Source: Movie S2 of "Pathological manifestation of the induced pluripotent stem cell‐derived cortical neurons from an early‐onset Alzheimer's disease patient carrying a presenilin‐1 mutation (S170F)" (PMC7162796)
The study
The authors made an induced pluripotent stem cell (iPSC) line from blood cells of a man with early-onset Alzheimer's disease who carried a heterozygous presenilin-1 mutation (PS1-S170F). They differentiated it into cortical neurons in culture and compared these with neurons from a cognitively normal control line.

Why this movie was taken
It is part of the live imaging of mitochondria in neurites. Neurons differentiated for 10 weeks were incubated for 15 min with Mito-tracker red and filmed at 37°C in 5% CO2. Red marks mitochondria; no other channel is shown. Single panel, labelled PS1-S170F, so these are the patient-derived neurons, with no drug treatment mentioned; the control is not in this file. There are 11 frames, and the printed clock runs from 00:00 to 00:25 s, or about 2.5 s per frame (the methods state a 2 s interval and recordings of up to 3.5 min, so the exact spacing is unsure). Scale bar 50 µm.

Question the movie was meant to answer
How do the mitochondria in these neurons behave over time; do any change position, and if so in which direction and how fast?

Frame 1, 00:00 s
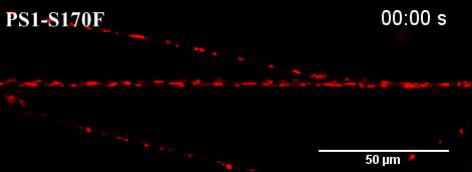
These patient-derived neurons keep their long processes supplied with mitochondria, which make ATP and buffer calcium far from the cell body. In neurons generally, kinesin-1, linked through TRAK and Miro, carries mitochondria along microtubules toward the plus ends, outward in axons, while dynein carries them back. At any moment most are parked, held by anchors such as syntaphilin or halted by local calcium. Mutant presenilin-1 alters γ-secretase and has been linked in other models to disturbed GSK3β signalling, tau and calcium, any of which could weaken this traffic. The film asks whether it is running here.

At time zero, mitochondria lie in single file along the thin upper and lower neurites, as separate dots and short rods with gaps of several micrometres; one rod in the upper neurite is about 6 µm long. The central process is packed almost end to end and is probably a bundle of several neurites, which the upper one appears to join. MitoTracker has loaded throughout, suggesting that many mitochondria hold a membrane potential, though its brightness is no calibrated measure.

One frame cannot reveal movement. Typical transport, 0.5–1 µm/s, would carry a mitochondrion roughly 12–25 µm in 25 s, easiest to follow in the sparse neurites. No cell body is identifiable, so outward and inward cannot yet be assigned.

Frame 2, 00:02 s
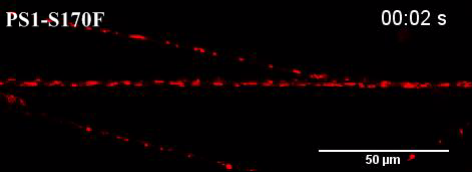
Most mitochondria stayed parked over this first interval, but one in the central process may be moving. Where the three neurites still run apart, about 40 µm before the junction, a faint short mitochondrion that trailed behind a docked one now overlaps it. That is a shift of about 3 µm toward the end of the process with a loose cluster of mitochondria beside it, or about 1.1 µm/s, a speed kinesin or dynein could produce. One step cannot separate a run from flicker, so it is only a candidate.

The dots and rods along the upper and lower neurites, including the 6 µm rod, keep their places and spacing, although a carried mitochondrion would have advanced about 1–2.5 µm. Anchoring to microtubules or motors in a pause could both explain this stillness. A narrow gap at the far right end of the central process looks more filled, a change of a micrometre or less that flicker could produce, so it is not evidence of transport or fusion.

Because most neuronal mitochondria are stationary at any moment, one interval cannot implicate the presenilin-1 mutation.

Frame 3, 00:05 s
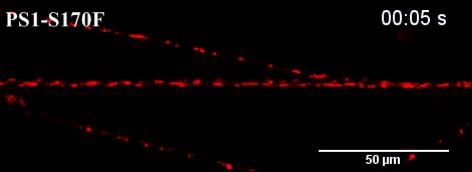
Transport is running in these patient-derived neurons. In the central process, the candidate mitochondrion has passed the docked one and now lengthens the near end of the next rod. It has gone about 6.5 µm toward the loose cluster in two successive steps, or about 1.3 µm/s, which fits a motor carrying it along a microtubule rather than wobble. Its docked neighbours keep their places as it passes, so it probably runs on a free track or in another neurite of the bundle.

Beyond the junction with the upper neurite, a second mitochondrion may have begun to move. Signal that sat against the far side of a large bright mitochondrion now appears at its near side, a shift of about 5 µm the same way, though the overlap makes this position uncertain.

The mitochondria of the sparse neurites keep their order and spacing after 5 s, when steady transport would have carried one about 2.5–5 µm, which favours docking, probably through anchors such as syntaphilin, although long pauses are also common. The filling at the far right end of the process has gone, so it was probably flicker. Without a cell body, the motor cannot be named.

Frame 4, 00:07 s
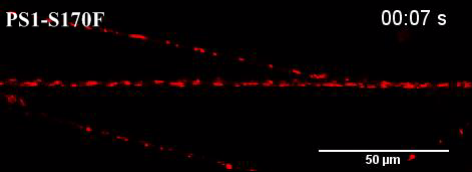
Beyond the junction, a mitochondrion comes into view as it leaves the bright one that hid it. Two bright docked mitochondria were separated by a faint stretch of about 4–5 µm. Signal now lies in that stretch as a new shoulder on the right one, while both main bodies stay in place. Its centre is about 1.6 µm nearer the left one than at 00:05 and nearly 7 µm from where it sat at 00:02, so one mitochondrion is probably crossing the gap rather than the docked pair growing toward each other. The left one's slight lengthening may be its leading tip. Touching outlines in a probable bundle do not show fusion.

The first traveller, on the fork side of the junction, has moved another 3.5 µm and lies over the docked rod it had reached. It has covered about 10 µm in 7.5 s, or about 1.4 µm/s. Both run toward the loose cluster, so both are probably carried by the same type of motor if they share a neurite.

Mitochondria in the sparse neurites still keep their places after about 7 s, further supporting docking or long pauses there.

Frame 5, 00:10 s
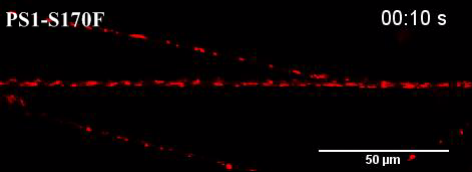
The mitochondrion crossing the gap has reached the left one of the pair. The gap it left behind has reopened to a dark stretch of about 2–3 µm, and the left mitochondrion now carries a dim extension on the side facing the gap, where the traveller lies after another step of about 3.3 µm. Both docked bodies hold their places. Steady progress in one direction is what motor transport predicts, whereas a tethered tip or a focus change should not move on along the process. It has advanced about 10 µm since 00:02, or about 1.3 µm/s.

The fork-side traveller has come out on the near side of the docked rod, lengthening its other end by a couple of micrometres. It has now moved about 13 µm in 10 s, again about 1.3 µm/s. The rod it passed is unchanged, so the two probably did not fuse.

Mitochondria in both sparse neurites keep their order and spacing after 10 s, when steady transport would have carried one about 5–10 µm, which strengthens the case for docking there. Moving and docked mitochondria thus coexist in the mutant neurons, so the mutation has not abolished transport.

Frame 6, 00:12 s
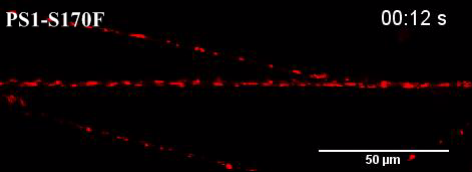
Two mitochondria keep moving while their neighbours in the central process stay docked. Beyond the junction, the traveller now overlaps the left bright mitochondrion of the pair. The dim extension on the side it came from has shortened by about 1 µm, and faint extra signal shows at the opposite side, about 4 µm further along. The overlap makes this position uncertain by about a micrometre. The right mitochondrion, already passed, changes slightly in outline without shifting, so nothing suggests a run in the other direction.

On the fork side, the other traveller has advanced about 3.2 µm and lies along the lower edge of the next docked mitochondrion. It has gone about 16.5 µm in 12.5 s, or about 1.3 µm/s, fast but within the range reported for axonal mitochondria (0.1–1.4 µm/s in earlier studies, PMC4865487).

In the sparse neurites, the dots and rods keep their order and spacing after about 12 s, when steady transport would have carried one roughly 6–12 µm. Docking remains more likely there than brief pauses.

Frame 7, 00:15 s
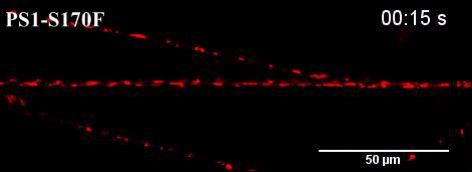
The mitochondrion travelling beyond the junction has now passed the left bright one of the pair and emerged on its other side, where it lengthens the near end of the next docked mitochondrion. The pair it crossed keeps its place, apart from small changes in outline, so it slid by without dragging or clearly fusing with either. Its step, about 1.2 µm, is short, but its last position was blurred by overlap, and its average since 00:02 is still about 1.2 µm/s.

The fork-side traveller also steps less, about 1.7 µm, and lies under the same docked mitochondrion, reaching its leading end. Motors often slow or pause briefly, and crowding at docked mitochondria could contribute. Overlap or uneven frame spacing could also produce short steps in both at once, so slowing is not established.

In the sparse neurites, the rods and dots keep their order and spacing after about 15 s, when steady motor transport would have carried one roughly 7–15 µm. Long-lived docking fits this best, although it could still be a long motor pause.

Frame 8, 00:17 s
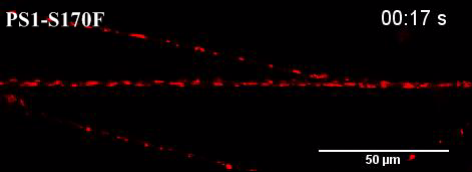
Both travelling mitochondria continue toward the loose cluster. On the fork side, one has left the docked mitochondrion that hid it and appears as a dim short streak in an otherwise dark gap, just behind the next docked one. It took a step of about 4.4 µm and has covered about 23 µm in 17.5 s, so any slowing in the last interval was brief or only apparent. Its appearance in a gap that was dark before shows displacement rather than a change in a neighbour's outline.

Beyond the junction, the other traveller has moved about 3 µm and overlies the docked mitochondrion it had reached, making it look brighter. It has advanced about 18 µm since 00:02, or about 1.2 µm/s. The bright pair it crossed is quieter now, with both bodies in their original places, as expected once nothing is passing them.

In both sparse neurites, the dots and rods keep their order and spacing after about 17 s, when steady transport would have carried one roughly 8–17 µm, so docking is still the best reading there.

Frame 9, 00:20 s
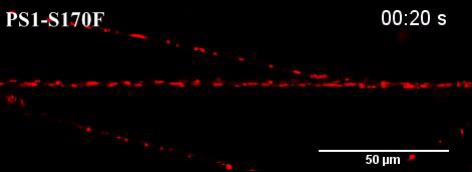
Motor-driven transport continues past docked mitochondria. Beyond the junction, the mitochondrion just left of the bright pair looks thinner and dimmer because the traveller that overlay it has moved on by about 2.3 µm. The next docked mitochondrion along, a short one, looks brighter because the traveller is now over it. The dimming is therefore a neighbour leaving, not lost membrane potential or fission. The traveller has covered about 20 µm since 00:02, or about 1.2 µm/s, and is approaching the junction with the upper neurite.

On the fork side, the other traveller has slipped past one docked mitochondrion and lies as a faint streak between it and the next, about 4.2 µm further on. It has moved about 27 µm in 20 s, an average near 1.3 µm/s. The docked mitochondria on either side hold their places.

In both sparse neurites the dots and rods keep their order and spacing, though steady transport would have carried one about 10–20 µm. Docking remains the best reading there, although a pause lasting the whole film so far cannot be ruled out.

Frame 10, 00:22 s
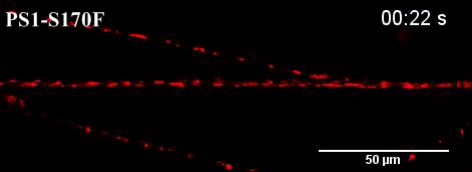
The mitochondrion travelling beyond the junction has entered the gap of roughly 1.3 µm between the short docked mitochondrion it overlay at 00:20 and the neighbouring rod. It moved about 2.2 µm, so signal now runs continuously from the rod across the gap, and the short docked mitochondrion is left thin and dim. The short one itself probably did not move, since the traveller had been adding to its brightness, and contact between outlines does not show fusion. This run spans about 22 µm since 00:02, at about 1.1 µm/s.

On the fork side, the other traveller has advanced about 2.7 µm and lies over the next docked mitochondrion. It has covered about 30 µm in 22.5 s, or about 1.3 µm/s.

Both runs keep one direction, toward the loose cluster, and no comparable run goes the other way. If both use one axon, the same motor probably drives them, but without a cell body this could be dynein carrying mitochondria inward or kinesin carrying them outward. The bright pair and the mitochondria of both sparse neurites keep their places.

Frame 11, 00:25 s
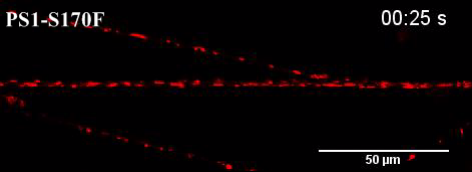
The mitochondrion travelling beyond the junction has probably gone on behind the neighbouring rod. The gap of about 1.5 µm has reopened and the short docked mitochondrion is a compact body again, as expected once nothing bridges them. Reopening shows neither fission nor a return journey. The traveller cannot be resolved within the rod, and the process has shifted slightly in focus or position, so its last step is uncertain. The fork-side traveller is likewise probably merged with the next docked mitochondrion, which looks slightly brighter.

Up to 00:22 these two covered about 22 and 30 µm in one direction, averaging about 1.1 and 1.3 µm/s if frames are 2.5 s apart. Such runs show that motors, microtubule tracks and energy supply suffice for fast transport in these patient neurons.

In both sparse neurites the mitochondria kept their order and spacing for 25 s, when steady transport would have carried one about 12–25 µm. Docking probably dominates there, though very long pauses remain possible. Whether mutant presenilin-1 changes how often mitochondria move needs longer recordings beside control neurons, because most mitochondria in healthy neurites are also stationary.

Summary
Neurons keep long neurites supplied with ATP and calcium buffering by carrying mitochondria along microtubules with kinesin and dynein, then docking most of them, partly through anchors such as syntaphilin. Both states appear in these patient-derived neurons. In the two sparse neurites, dots and short rods, including one about 6 µm long, kept their order and spacing from 00:00 to 00:25, when steady motor transport would have carried one roughly 12–25 µm. In the packed central process, probably a bundle, most mitochondria also stayed docked, but two short, dimmer ones travelled past them. One, on the fork side of the junction with the upper neurite, covered about 30 µm between 00:00 and 00:22. The other, beyond the junction, covered about 22 µm between 00:02 and 00:22. As each passed behind or over docked mitochondria, it made them seem to lengthen, brighten, bridge or dim in turn, while their bodies stayed put. Docking is the likeliest reason for the stillness elsewhere, though very long pauses could look the same.

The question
Yes: two mitochondria make sustained runs, both in the central process and both toward its left end, where the loose cluster lies. They average about 1.3 and 1.1 µm/s at 2.5 s per frame, or about 1.6 and 1.3 µm/s if frames are 2 s apart. No comparable run in the opposite direction stands out, and about fifty other resolvable mitochondria stay in place. Without a cell body, outward and inward, and therefore kinesin and dynein, cannot be assigned. Fainter or shorter runs hidden among docked mitochondria cannot be excluded. Transport is clearly possible with PS1-S170F, but two runs in 25 s say nothing about whether it is reduced. The companion control film, only about 12 s in the frames examined, is too short for a rate comparison.

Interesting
First, the central process holds far more mitochondria per length than its sparse neighbours, and travellers pass docked mitochondria without shifting them. It may be a bundle, or a dendrite beside axons; I favour a bundle, with moderate confidence. MAP2, tau and tubulin staining, or sparse labelling of single neurons, would decide.

Second, most mitochondria in the sparse neurites are dots or short rods, with one much longer. Short mitochondria are normal in axons, but excess fission is possible. Confidence in a disease link is low. Measure lengths in control and gene-corrected neurons, then inhibit Drp1.

Third, both travellers move the same way, along the same edge of the process and at similar speeds. They may share one axon, or one direction may predominate because outward traffic is weakened; in mouse neurons expressing P301L tau, outward transport falls while return transport is unchanged (PMC9561864). With two runs, chance is at least as likely, so confidence is low. Microfluidic chambers that fix axon direction, minutes-long recordings beside control and gene-corrected neurons, and dynein or kinesin inhibition would separate these.

